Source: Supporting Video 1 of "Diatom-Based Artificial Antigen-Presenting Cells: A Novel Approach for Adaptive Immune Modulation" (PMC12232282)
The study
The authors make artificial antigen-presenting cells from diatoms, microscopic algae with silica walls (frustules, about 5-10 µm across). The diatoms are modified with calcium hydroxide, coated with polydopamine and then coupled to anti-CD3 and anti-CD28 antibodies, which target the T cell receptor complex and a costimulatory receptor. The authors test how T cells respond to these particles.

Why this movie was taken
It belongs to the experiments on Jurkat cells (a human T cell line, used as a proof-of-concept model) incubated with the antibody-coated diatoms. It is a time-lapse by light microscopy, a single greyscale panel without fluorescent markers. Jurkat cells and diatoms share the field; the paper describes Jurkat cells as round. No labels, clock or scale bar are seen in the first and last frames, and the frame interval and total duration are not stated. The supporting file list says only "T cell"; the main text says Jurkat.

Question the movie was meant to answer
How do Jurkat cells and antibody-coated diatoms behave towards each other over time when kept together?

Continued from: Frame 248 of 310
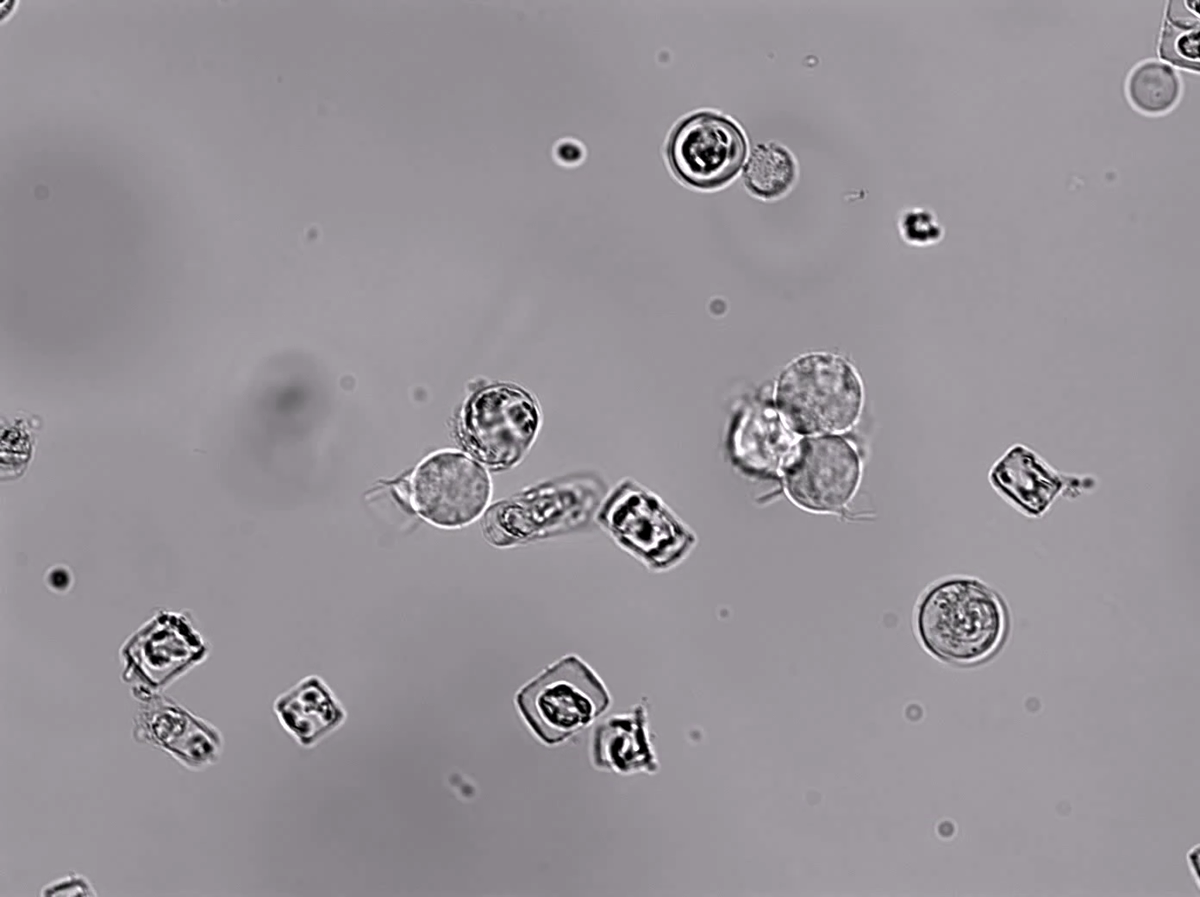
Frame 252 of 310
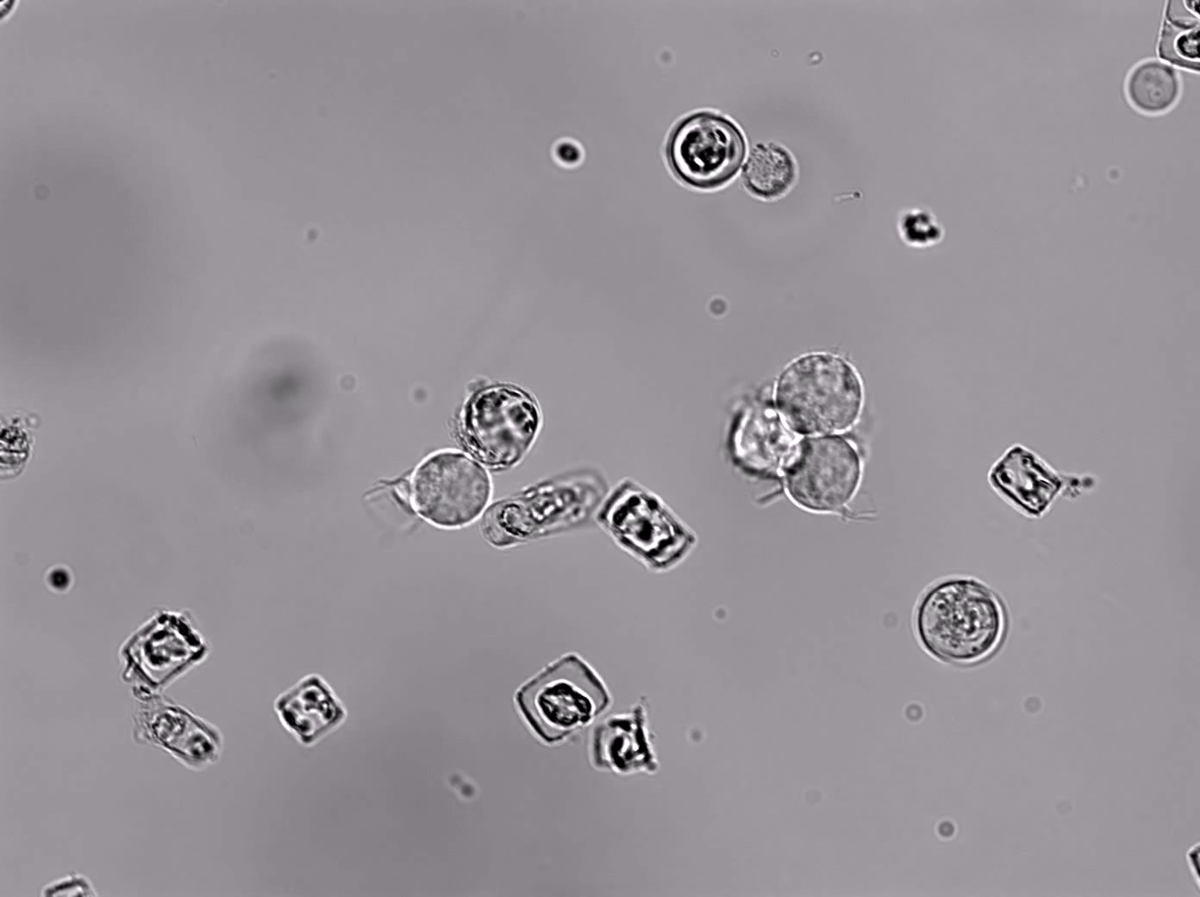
The Jurkat cells did not visibly change over these four frames. The paired cell's body stays round between its fringed partner and the tilted diatom, keeps its narrow junction, and flattens toward neither. Its forked process holds its length and spread on the free side, and the three-cell cluster keeps its arrangement. Any receptor signalling at these contacts is therefore still not producing visible spreading.

The blurred body on the side of the forked process jumps back in the first step, then creeps forward again. The jump is probably how the video renders a faint, defocused object; only the slow creep could be drift, and four frames are too few to measure it. Persistence over so short a time cannot distinguish antibody binding from resting in place. The small pale rod near the cluster turns again, as Brownian motion would allow, and no isolated diatom gains a T cell.

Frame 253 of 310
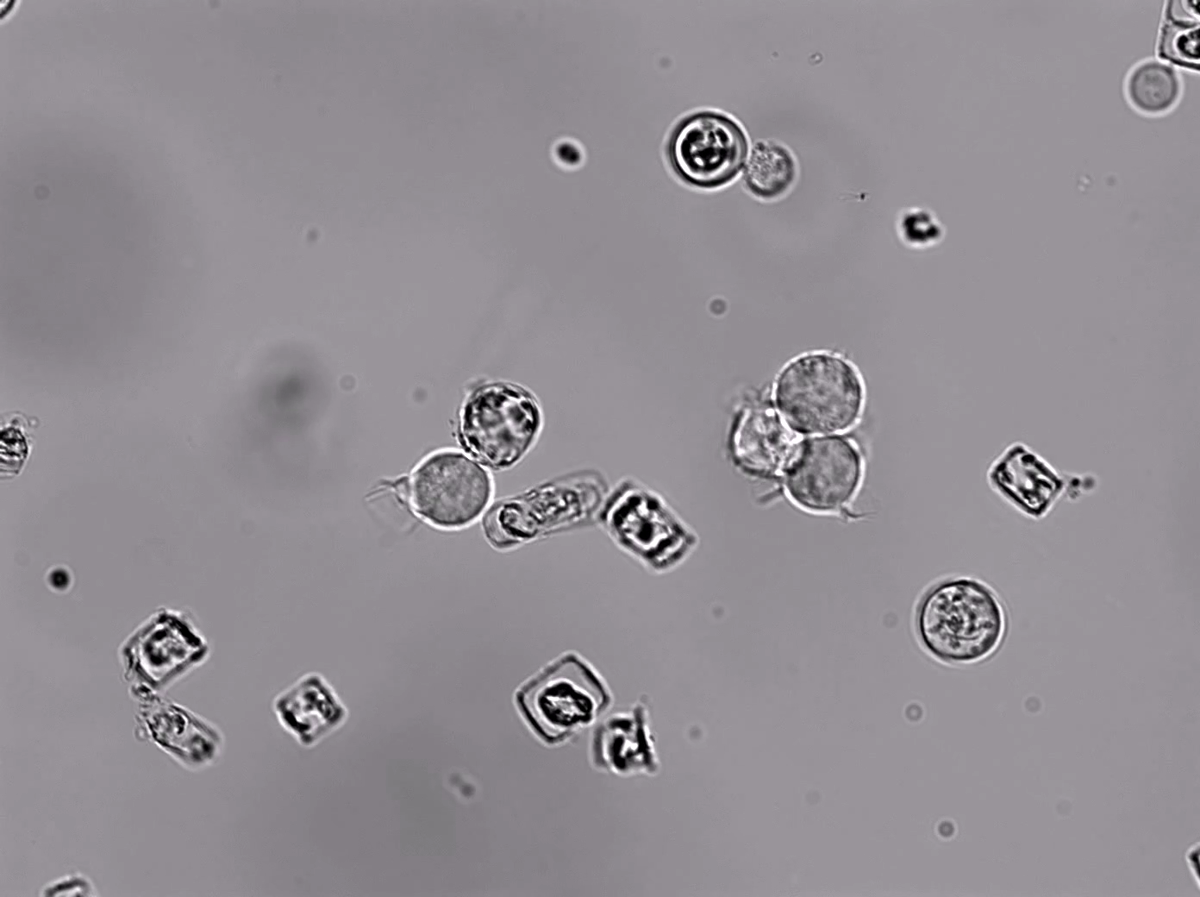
The Jurkat cells did not visibly change over this single frame step. The paired cell's body stays round, with a narrow junction to its fringed partner and no flattening toward the tilted diatom, and the three-cell cluster keeps its arrangement. Any receptor signalling at these contacts still has no visible effect on cell shape.

The paler cluster cell looks smoother and the tilted diatom's far wall crisper, but settled frustules all over the field soften at the same instant. A shift of the focal plane away from the settled frustules, with an image refresh, therefore explains this better than cortical remodelling or renewed settling. It also shows that the far wall lies higher than the settled frustules, so the diatom is still tilted. The partner's fringe looks like a few separate granules here, which could be attached debris or surface blebs.

The small pale rod now looks like a compact dot with a faint trace, consistent with tipping by Brownian motion, though the refresh may exaggerate it.

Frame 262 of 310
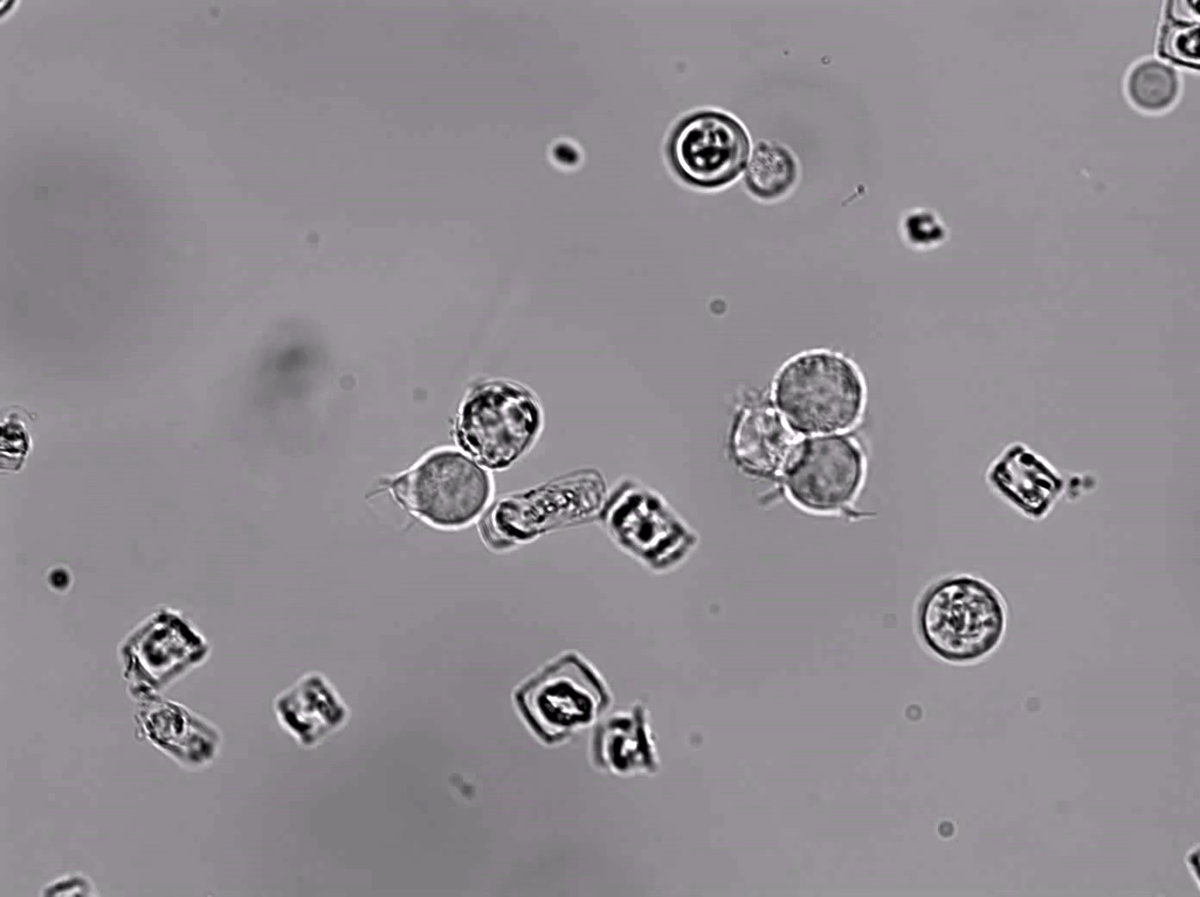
The tilted diatom beside the paired Jurkat cell sinks further, while the cell itself does not spread toward it. The frustule's far end, soft until now, sharpens into a clear outline. Its near end instead takes on the thick, dark outline that the settled frustules around it show, as if it has reached their level. A small focus change contributes, but at a comparable focal plane some thirty frames earlier the near end was sharp and the far end blurred, so most of the change is real descent. The far end now lies close against the neighbouring box-shaped diatom. The Jurkat cell's margin facing the newcomer stays rounded, and its junction with the fringed partner stays narrow, so neither contact shows visible antibody-driven reshaping.

On the free side, the cell's forked process looks like a tapered wedge joined to the cell body, without clearly reaching farther out. Cortical actin could be reshaping its base, but a small roll of the cell could present the same fold edge-on.

The three-cell cluster is essentially unchanged, and the small pale rod turns again, as Brownian motion would allow. No isolated diatom gains a T cell.

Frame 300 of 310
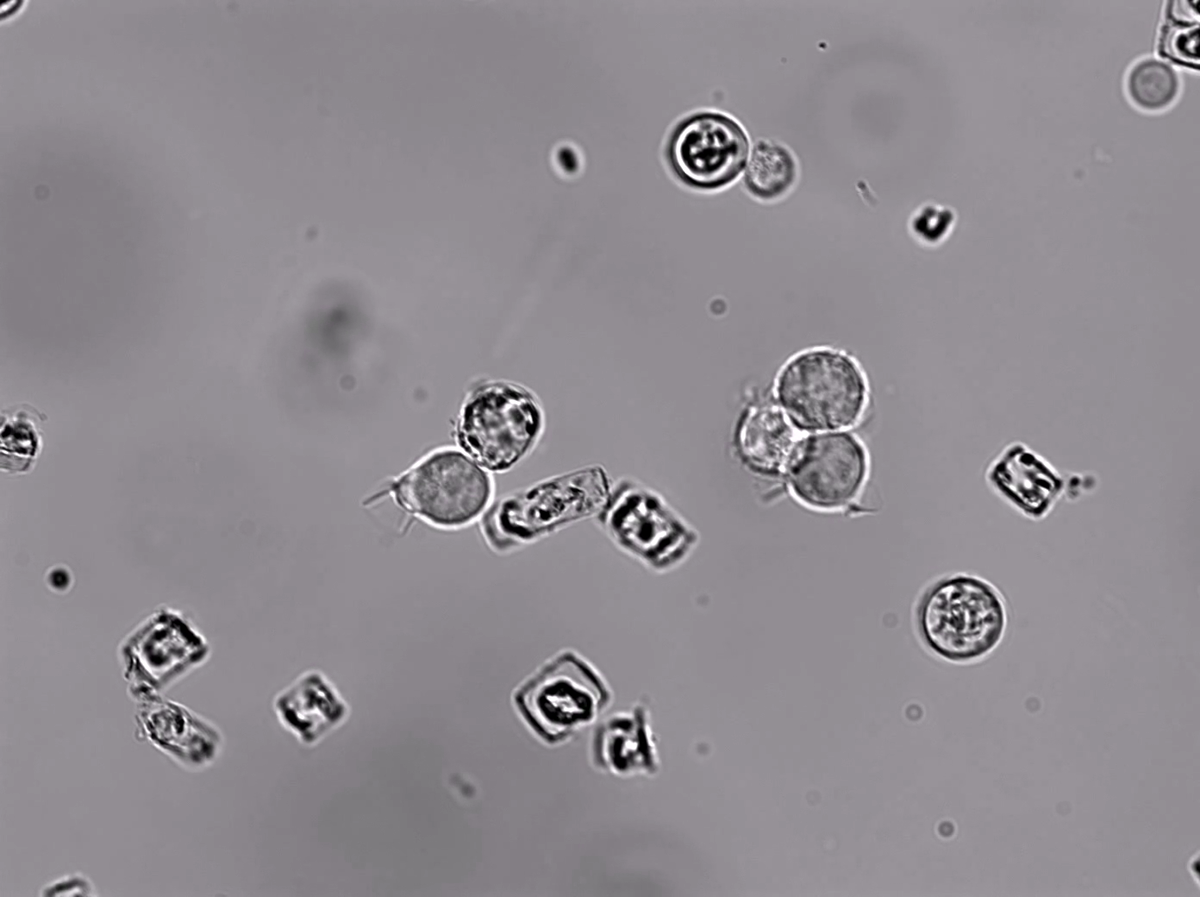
The diatom beside the paired Jurkat cell comes closer to lying flat. Its far end sharpens from a soft, rounded tip into a straight end wall between parallel sides and edges outward, so a rigid silica frustule lying on its side is now the best reading. Its near end keeps the thick outline of the settled frustules while the far end is in sharp focus, so a slight tilt remains, perhaps because the far end rests against the neighbouring box-shaped diatom. The near end still lies against or very close to the Jurkat cell, which shows no visible flattening toward it.

On that cell's free side, the wedge resolves into a clear, tapered cap ending in a straight spike, with a second fine prong beneath it, so the cell is drop-shaped while its granular body stays round. The spike reaches only marginally farther out and points against the drift, so flow is unlikely to be stretching it. Actin-supported protrusion is possible, but a slight roll could expose existing processes, and neither faces a frustule.

The blurred body nearby moves steadily past. The three-cell cluster edges slightly the same way but stays joined, suggesting the cells cohere without being firmly anchored below.

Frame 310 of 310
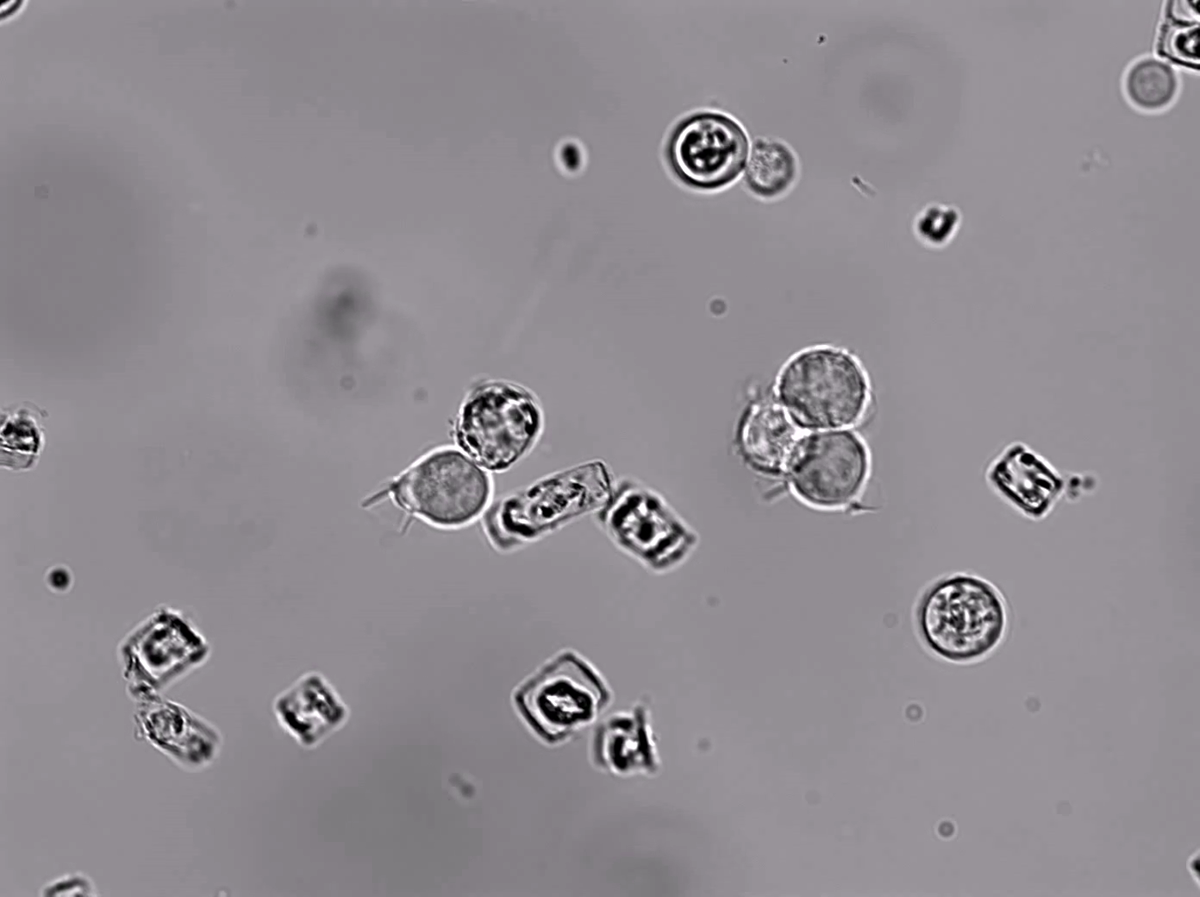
The Jurkat cells end the movie holding their contacts without visible spreading. The paired cell keeps its round granular body, its junction with the fringed partner is still narrow, and its two prongs keep essentially the same length and angle on the side away from both neighbours.

The elongated diatom is still adjusting: its end wall sharpens, and the whole frustule edges a few hundredths of a cell diameter along the drift, its far end slightly more than its near end. Last levelling or a small nudge from the flow would explain this, since the blurred body nearby moves the same way. Its near end is thus not visibly tethered to the T cell, though a shift this small does not exclude binding.

Overall, existing contacts persist and a diatom settles beside a T cell, but no cell visibly crawls to a frustule or reshapes against one. The movie therefore supports stable association under weak drift, without showing receptor binding or activation. Both would need a signalling reporter and diatoms lacking the antibodies for comparison.

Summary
Jurkat T cells should bind these diatoms through anti-CD3 and anti-CD28, which can trigger signalling and actin-driven spreading. Times are frame numbers, because the frame interval is unknown. At frame 1, one Jurkat cell already touches a round, dark, fringed partner (probably a diatom), three cells adhere to one another, and two smaller round bodies touch other diatoms. These associations last to frame 310. The paired cell's junction stays narrow, while the three-cell cluster drifts by a fraction of a cell diameter, turns by roughly 15–20 degrees and draws slightly closer, probably in weak flow.

A blurred body visible from frame 1, more than two cell diameters away, drifts toward the paired cell and comes alongside by about frame 138. Its sideways motion then nearly stops as it sinks into focus. By frame 224 it is recognisable as a tilted diatom with its end nearest the cell lowest; the far end comes down by frames 262–310 beside a neighbouring diatom, and a slight tilt probably remains. The cell does not flatten toward it. The cell's main shape change is on its free side: from about frame 108 a fine protrusion reaches steadily farther out, opens into a forked wedge by frame 224 and becomes a tapered cap with two prongs by frames 300–310, extending about two-thirds of a cell diameter beyond the round body. Active extension or a small roll of the cell could explain this. Most other frustules stay in place, a few shifting or turning slightly. The focal plane shifts around frames 36–50 and 226–260, so brief texture changes then are not cell responses.

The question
The movie answers this partly. Jurkat cells and diatoms can remain side by side: the cell and its fringed partner stay together from frame 1 to 310, and a second diatom drifts in and settles beside the same cell. Drift and settling, rather than visible crawling or capture, bring that diatom in. No Jurkat cell visibly spreads over or engulfs a frustule, and most diatoms gain no T cell. The partner's identity and the second contact are uncertain, drift is weak, and there is neither an uncoated control nor a signalling marker. Specific binding and activation therefore remain unproven.

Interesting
First, the paired cell's growing processes lie opposite both neighbours. It could be polarising away from its contacts, or rolling so that an existing membrane fold comes into profile. The cell body itself moves only a few hundredths of its diameter, no more than some untouched frustules do, so it is not evidence of crawling. Confidence in polarisation is low; live actin and membrane imaging in three dimensions, with and without antibodies, would separate these.

Second, three Jurkat cells hold together throughout and turn as a unit. I am confident they cohere, but the cause is unknown: adhesion molecules such as LFA-1 (although the Jurkat E6.1 clone expresses little of it, PMC8343233), incomplete separation after division, or sticky debris from the paler, perhaps damaged member. Blocking LFA-1, a viability dye and earlier imaging would test this.

Third, the diatoms keep dense internal material, so they are probably not empty shells. I am fairly sure it is there, but not what it is. Residual cell contents might leak and affect T cells independently of the antibodies; staining for organic matter and testing conditioned medium on T cells would show whether this matters.

